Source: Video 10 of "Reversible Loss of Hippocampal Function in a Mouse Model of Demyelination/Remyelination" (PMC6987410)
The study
The authors use two-photon microscopy through a window implanted over the hippocampus to record neurons in living mice, week after week, before, during and after a diet containing cuprizone, a toxin used to model demyelination and remyelination. Control mice stay on normal diet.

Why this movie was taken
It is a control recording of spontaneous activity in the DG of a Thy1-jRGECO1a mouse, lightly anaesthetised and on normal diet. Which mouse and which recording day are unsure. Projection neurons express the red calcium indicator jRGECO1a (shown in grey, brighter when calcium rises); signal is expected mostly in the cytosol, with nuclei much dimmer. One field of view, excited at 1100 nm; recordings were acquired at 30 Hz for 200 s, and the printed clock runs from 0.20 to 199.73 s. No scale bar.

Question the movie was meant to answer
What spontaneous calcium activity, if any, do DG neurons of a control mouse show during the recording?

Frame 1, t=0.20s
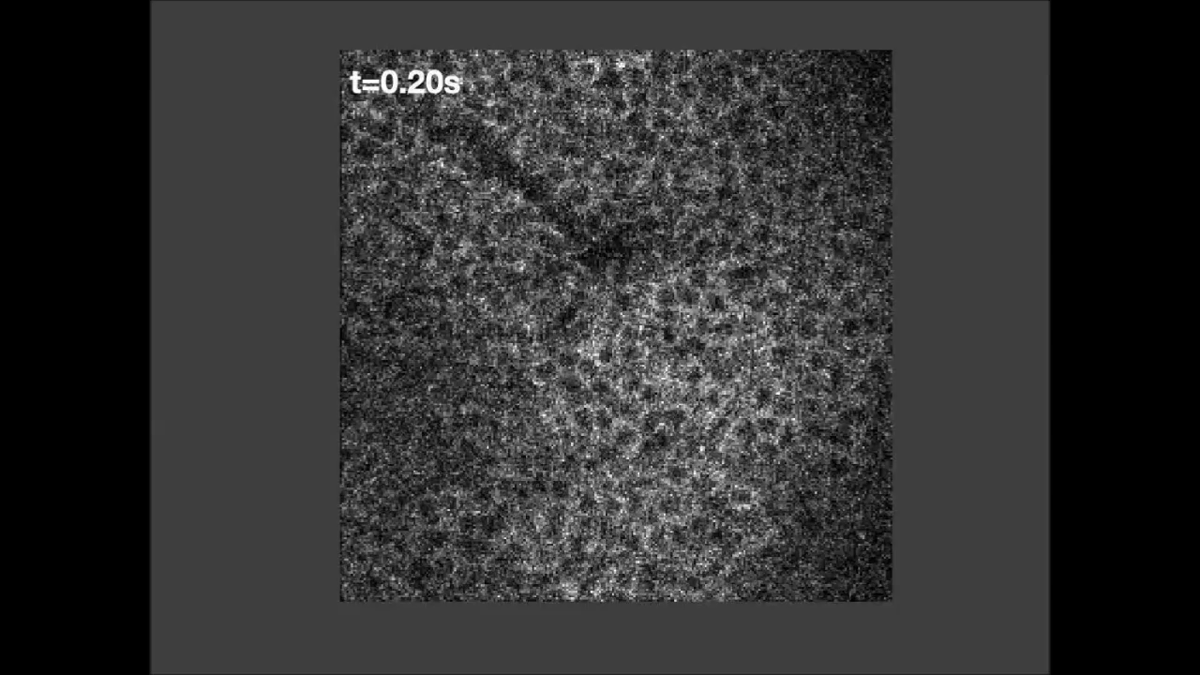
The movie looks onto a sheet of densely packed neurons in the dentate gyrus, most likely granule cells, given how small and crowded the somata are. Each cell appears as a dim honeycomb unit: jRGECO1a fills a thin rim of cytosol, and the large nucleus, which mostly lacks indicator, leaves a dark centre. The dark diagonal band that widens among the cells is probably a blood vessel, which carries no indicator and may also shadow the tissue beneath it.

Granule cells receive cortical input from the entorhinal cortex and pass it to CA3 through mossy fibres. From other work, they rest at hyperpolarised potentials under strong local inhibition, so few fire at any time. When one does spike, voltage-gated channels admit calcium, jRGECO1a binds it and the soma brightens quickly, then fades over roughly a second as calcium is pumped out and buffered. The recording asks how often this happens without a stimulus, under light anaesthesia, in a mouse with normal myelin.

At the start the population looks to be at rest. No soma clearly outshines its neighbours, and the cytosolic rims sit near a common low level. The broad regional differences in brightness probably reflect depth and illumination. A single noisy frame cannot exclude small transients.

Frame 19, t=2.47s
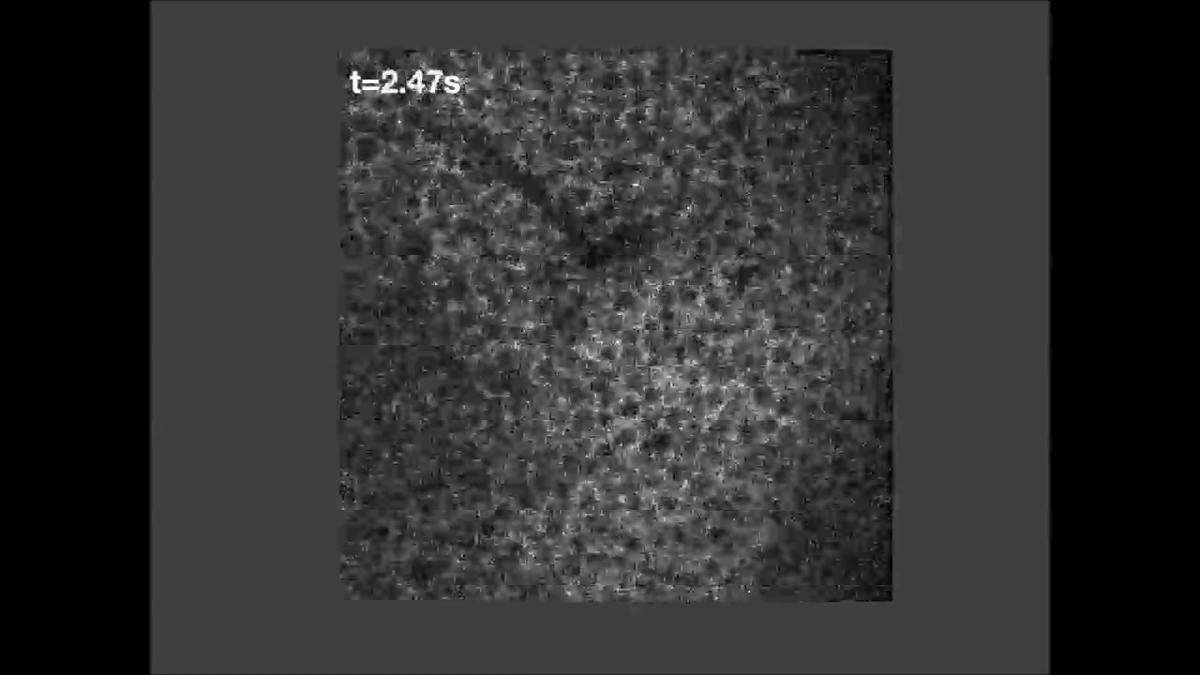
A few small sites already go through brief calcium rises while most of the granule cell layer stays near rest. One lies in the brightest part of the layer: it stands out by about 0.9 s, is still raised in the same place near 2.1 s, and no longer stands out at 2.5 s. Persistence at one spot argues against random noise, and the time course fits a short burst of spikes, with jRGECO1a fading as calcium is cleared. The site is smaller than a soma, so it could be part of a cell's cytosolic rim or a crossing dendrite.

A stronger rise, peaking near 1.3 s, occurs in a cell cut off by the left edge of the field, and a soma-sized patch below the vessel is bright only near 0.9 s. Most neighbours do not brighten with them, so there is no sign of a population wave, which fits the sparse firing known for granule cells. The smoother, dimmer look at the end is probably video compression, not a general fall in calcium.

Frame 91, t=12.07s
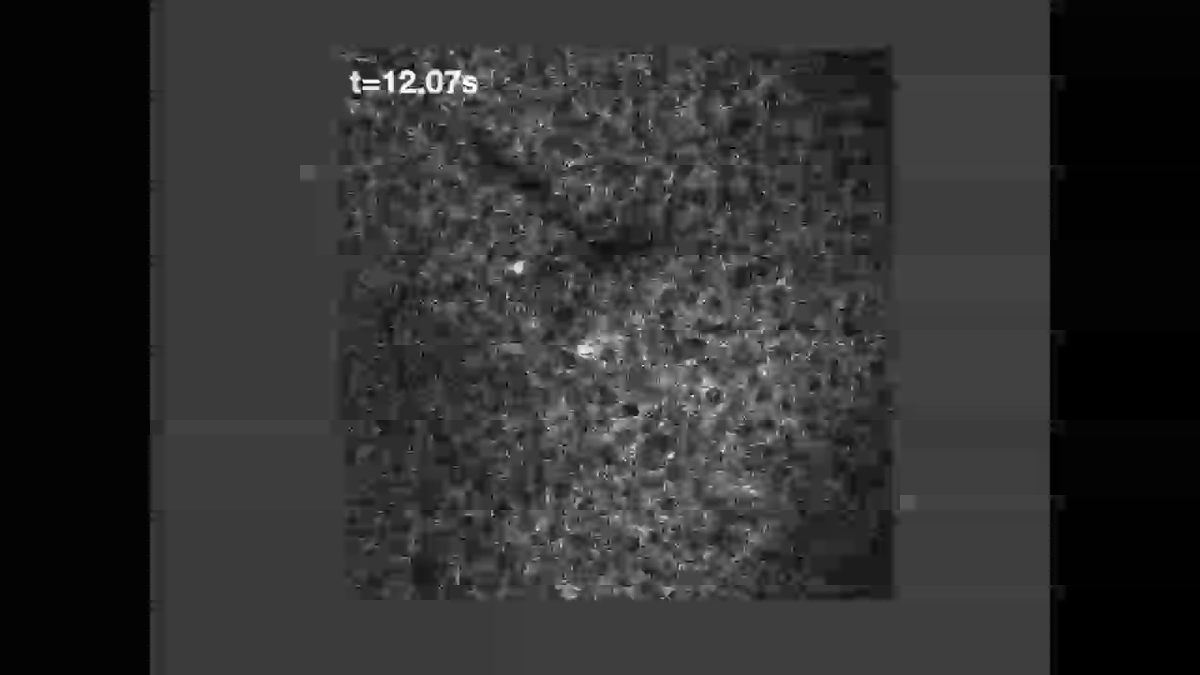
Individual granule cells keep firing, one or a few at a time, and different cells take turns. The small site active in the first two seconds brightens again in the same place near 4.1 s, a probable repeat. Soma-sized cells below the vessel follow near 7.3 s and 7.7 s. The strongest event comes at 9.3–9.7 s, when a soma-sized patch beside the wide end of the vessel and a compact site about five cells away rise together; the compact one is still bright at 10.5 s.

Three more sites are bright together by 11.7 s, one below the vessel and two farther into the bright region. At 12.1 s another lights up near the vessel just as the one below it starts to fade. Each probably reports a spike or short burst, with calcium entering through voltage-gated channels and then cleared within about one to two seconds.

The cells between stay dim, so nothing suggests a spreading wave. Shared entorhinal input could drive the near-simultaneous rises, but they may be chance. Strong local inhibition probably keeps the rest silent.

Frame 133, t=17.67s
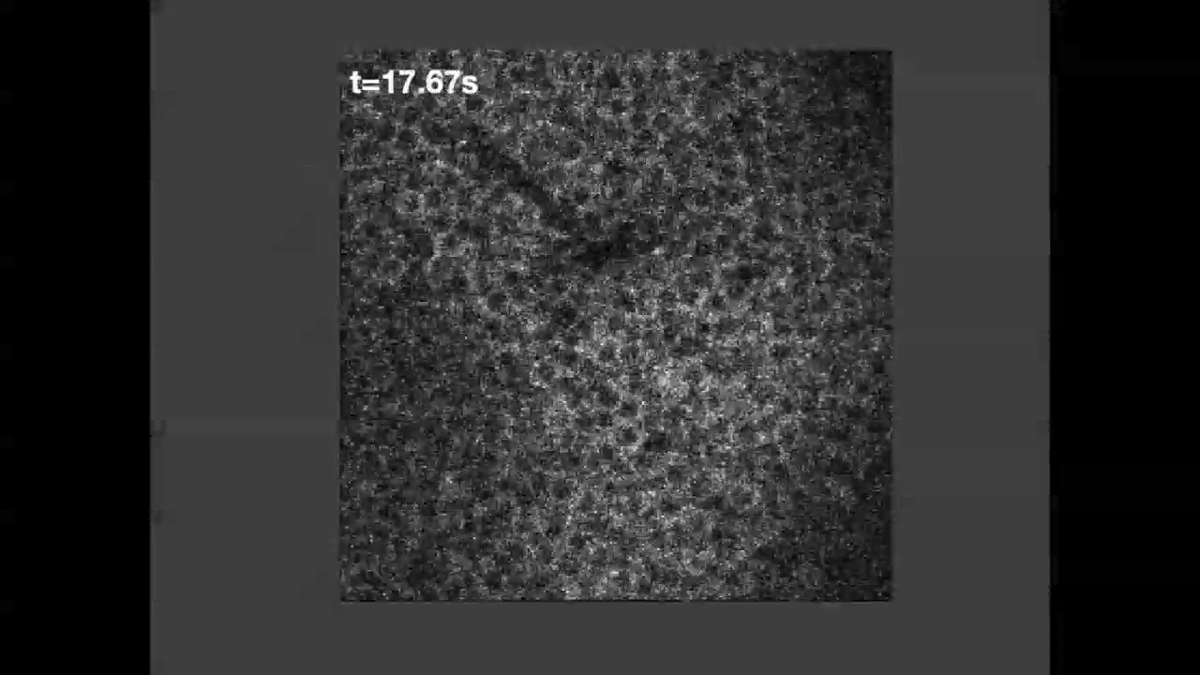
The granule cells active at 12.1 s recover one after the other, and a few seconds later a clearly ringed soma fires. The cell nearer the vessel, which began about 0.8 s after its partner, is still bright at 12.9 s when the partner has largely dimmed, so the later start is enough to explain its later fall. A third site, in the lower part of the layer, is bright at 12.5–12.9 s and gone by 13.3 s. A small oblique process along the side of the vessel rises at 14.1 s.

At 16.5 s a cytosolic rim a few cells below the vessel brightens around a dark nucleus, as expected when calcium rises around a nucleus with little indicator, and it fades within about a second. A compact site beside the wide end of the vessel peaks with it, at 16.5–16.9 s. Another small site, beyond the wide end, peaks at 17.3 s. Cells between them stay dim, so common input or chance is likelier than local spread.

The grainier last view is probably compression, not widespread activity.

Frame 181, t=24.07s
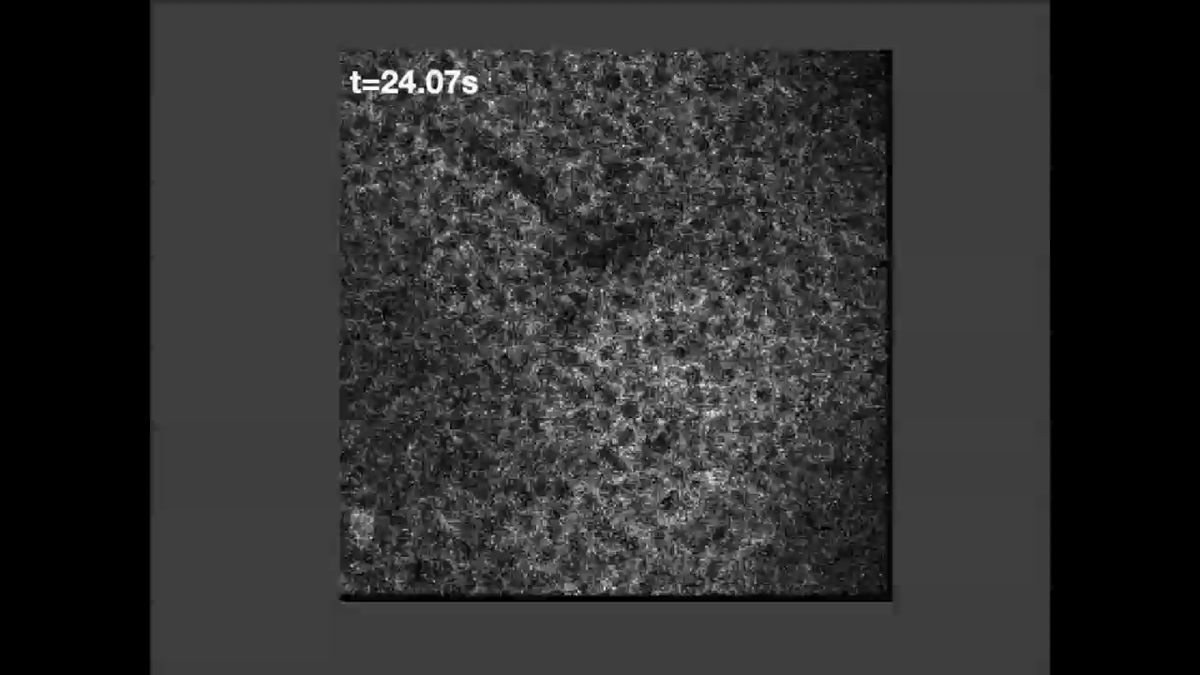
One cell in the dim tissue below and left of the brightest region fires strongly, then the granule cell population is quiet for about five seconds before two more sites brighten. The first is already rising at 17.7 s, far outshines its neighbours at 18.1 s and has nearly faded by 18.9 s, as a short spike burst would do. From then to 22.9 s only weak, uncertain spots flicker, so sparse firing still describes this layer.

At 24.1 s a compact patch in the dim lower corner rises well above its neighbours, having been indistinguishable from them at 22.9 s. A calcium rise within about a second fits a burst of spikes. The patch looks filled and somewhat larger than one granule cell, without a dark nucleus. It may be two adjoining cells, a soma cut above or below its nucleus, or possibly a larger neuron. A second, smaller rise appears at the same moment low in the bright region, many cells away, so shared input or chance explains the pairing better than spread.

Empty margins along two sides show that the image was realigned after sideways tissue movement, but the surrounding cells keep their pattern.

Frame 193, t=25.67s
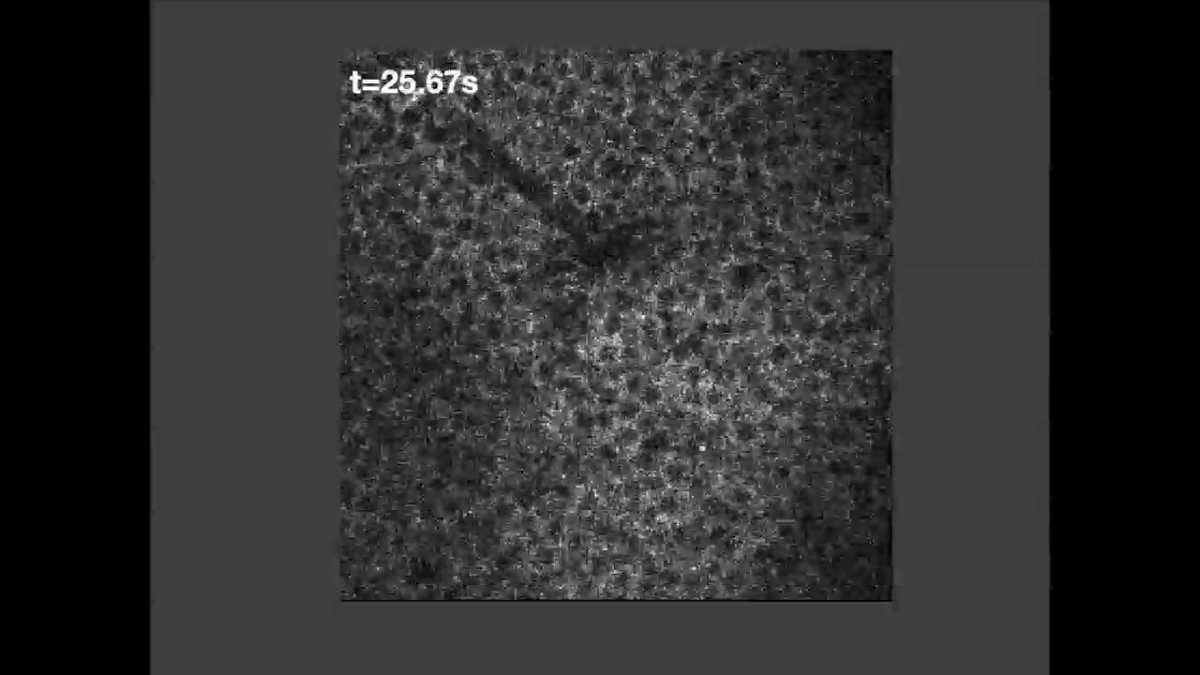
The active patch in the dim lower corner fades in place, which favours a calcium transient. It is already weaker at 24.5 s, barely separable from its neighbours at 24.9 s and gone by 25.3 s, about the pace expected as the cell pumps and buffers calcium and jRGECO1a releases it. The empty margins have mostly closed by 24.5 s while the patch is still visible, so sideways movement alone does not explain it. The vessel edge and dark nuclei also become clearer over this interval, however, so a drift in depth could still contribute. No nucleus appears as it fades, leaving its cell type unresolved.

Below the vessel, in the brightest part of the layer, a small site stands out from 24.5 s and forms a partial ring around a dark centre at 25.3 s, then weakens by 25.7 s. This is probably a modest calcium rise in one granule cell's cytosolic rim. Neighbours do not follow either event, so activity remains sparse.

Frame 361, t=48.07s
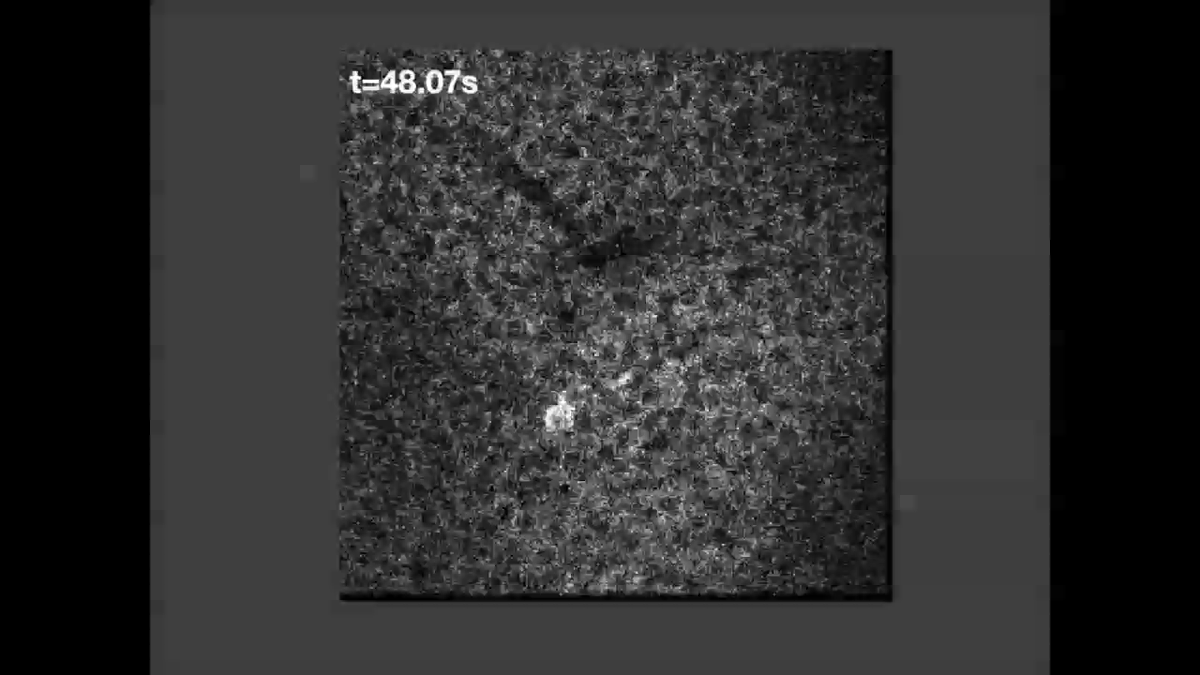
Several neurons fire in turn, and one soma below the vessel is active repeatedly. The first strong event is a soma-sized cell low in the bright region, the brightest structure in the field at 26.5 s and faded by about 27.5 s; it lies where a weaker rise occurred at 24.1 s and brightens weakly again near 40.9 s. A ringed soma left of the vessel follows at 31.7 s, and a small site near the lower edge at 34.9 s.

The repeating soma shows a modest rim around a dark nucleus at 36.9 s and is back at the common level by 40.5 s. It rises far higher at 46.5 s, falls to about half by 47.3 s, then brightens fully again at 47.7–48.1 s, with a small projection that may be the base of a dendrite. Two bursts about a second apart would explain this; the surrounding cells hold their pattern through the dip, so a focus change is unlikely.

A short, narrow site nearby switches on at 42.9 s and stays high for about three seconds, much longer than most transients here, and is weakly bright at 48.1 s. It may be a dendrite or a rim cut obliquely; sustained firing or slow clearance could explain the plateau. Most cells stay near baseline.

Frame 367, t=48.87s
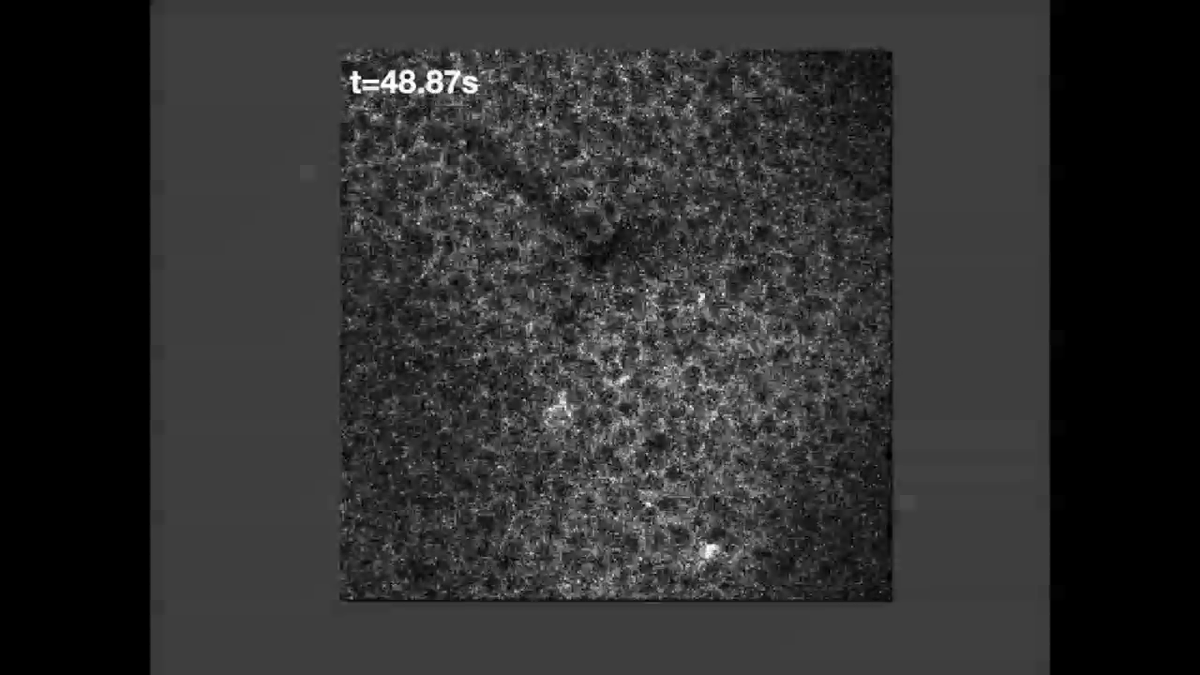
The neuron below the vessel is now recovering from its latest calcium rise while a different cell starts one. Its cytosolic rim dims steadily from 48.1 to 48.9 s, to about half its height, the dark nucleus and small projection staying visible in place, as expected when calcium is pumped out and buffered faster than any new spikes can replace it. The narrow site nearby fades by a similar proportion. The surrounding cells keep their pattern, so both falls more likely reflect calcium clearance than a change of focus.

Near the lower edge of the field, a compact site that was barely distinguishable at 48.1 s is bright by 48.5 s and stays bright at 48.9 s. That fast onset suggests a spike burst, though the site is smaller than the ringed soma and shows no nucleus, so it may be a cell cap or dendrite. A fainter site in the dim tissue left of the ringed neuron peaks at 48.5 s. Cells between these sites stay near baseline, so the overlap looks like independent firing rather than a spreading wave.

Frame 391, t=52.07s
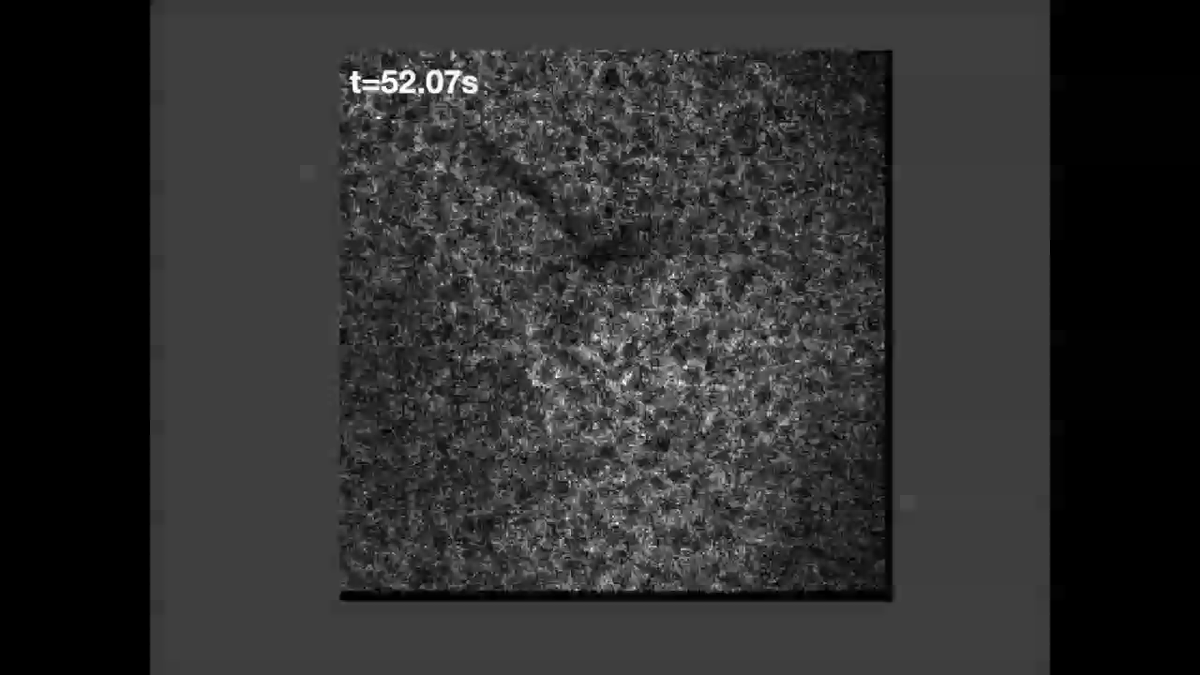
Firing passes from one small group of granule cells to another as earlier transients clear. The ringed neuron below the vessel keeps dimming at 49.3 s and has merged with its neighbours by 50.1 s. The compact site near the lower edge peaks at 49.3 s, is still raised at 50.1 s and has gone by about 51 s, so its calcium rise lasted roughly two seconds, long enough to suggest a sustained burst rather than one spike.

The narrow site nearly disappears at 49.3 s, then brightens strongly in the same place at 50.1–50.5 s before weakening. This favours renewed calcium entry over slow clearance alone.

A second granule cell, about two cell spacings from the first ringed neuron, shows a faint partial rim at 50.9 s, a bright ring around a dark nucleus at 51.3–51.7 s, and is much weaker at 52.1 s. It is probably the cell that showed a ring in the same place at 16.5 s. Successive firing in near neighbours may reflect shared input or chance; most surrounding cells remain near baseline.

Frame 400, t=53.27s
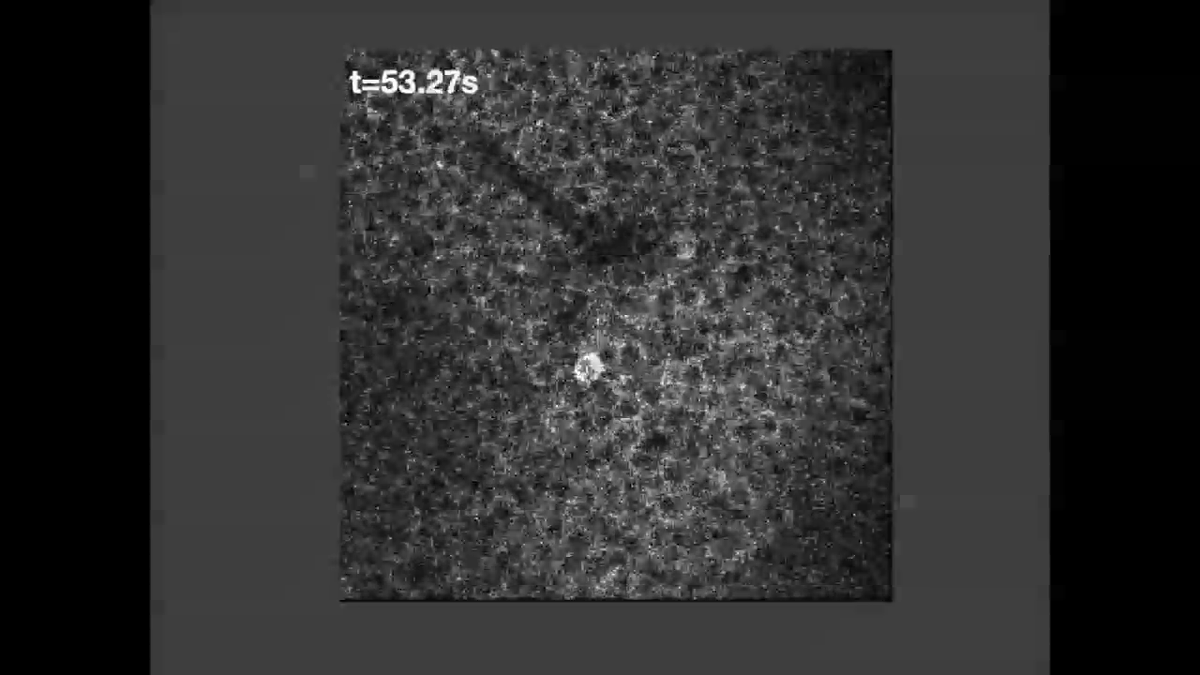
A granule cell below the vessel fires strongly, giving one of the clearest somatic calcium rises so far, after about a second in which the layer stays near baseline. The soma is not distinct at 52.9 s, yet by 53.3 s its cytosol far outshines its neighbours. A rise within 0.4 s fits a burst of spikes opening voltage-gated calcium channels. The vessel changes little over that step, so a depth shift alone is an unlikely cause. The cell's dark centre is small and broken, perhaps because the optical section grazes the nucleus or bright cytosol above and below blurs into it. It lies two to three cell spacings from each of the two earlier ringed neurons, so it is a third cell, and probably the one that brightened in this place at 7.7 s.

A second, weaker soma-sized site appears at 53.3 s beside the wide end of the vessel, about one cell from the compact site that flashed at 16.5–16.9 s. Cells between the two stay dim, so shared input or chance explains the pairing better than local spread.

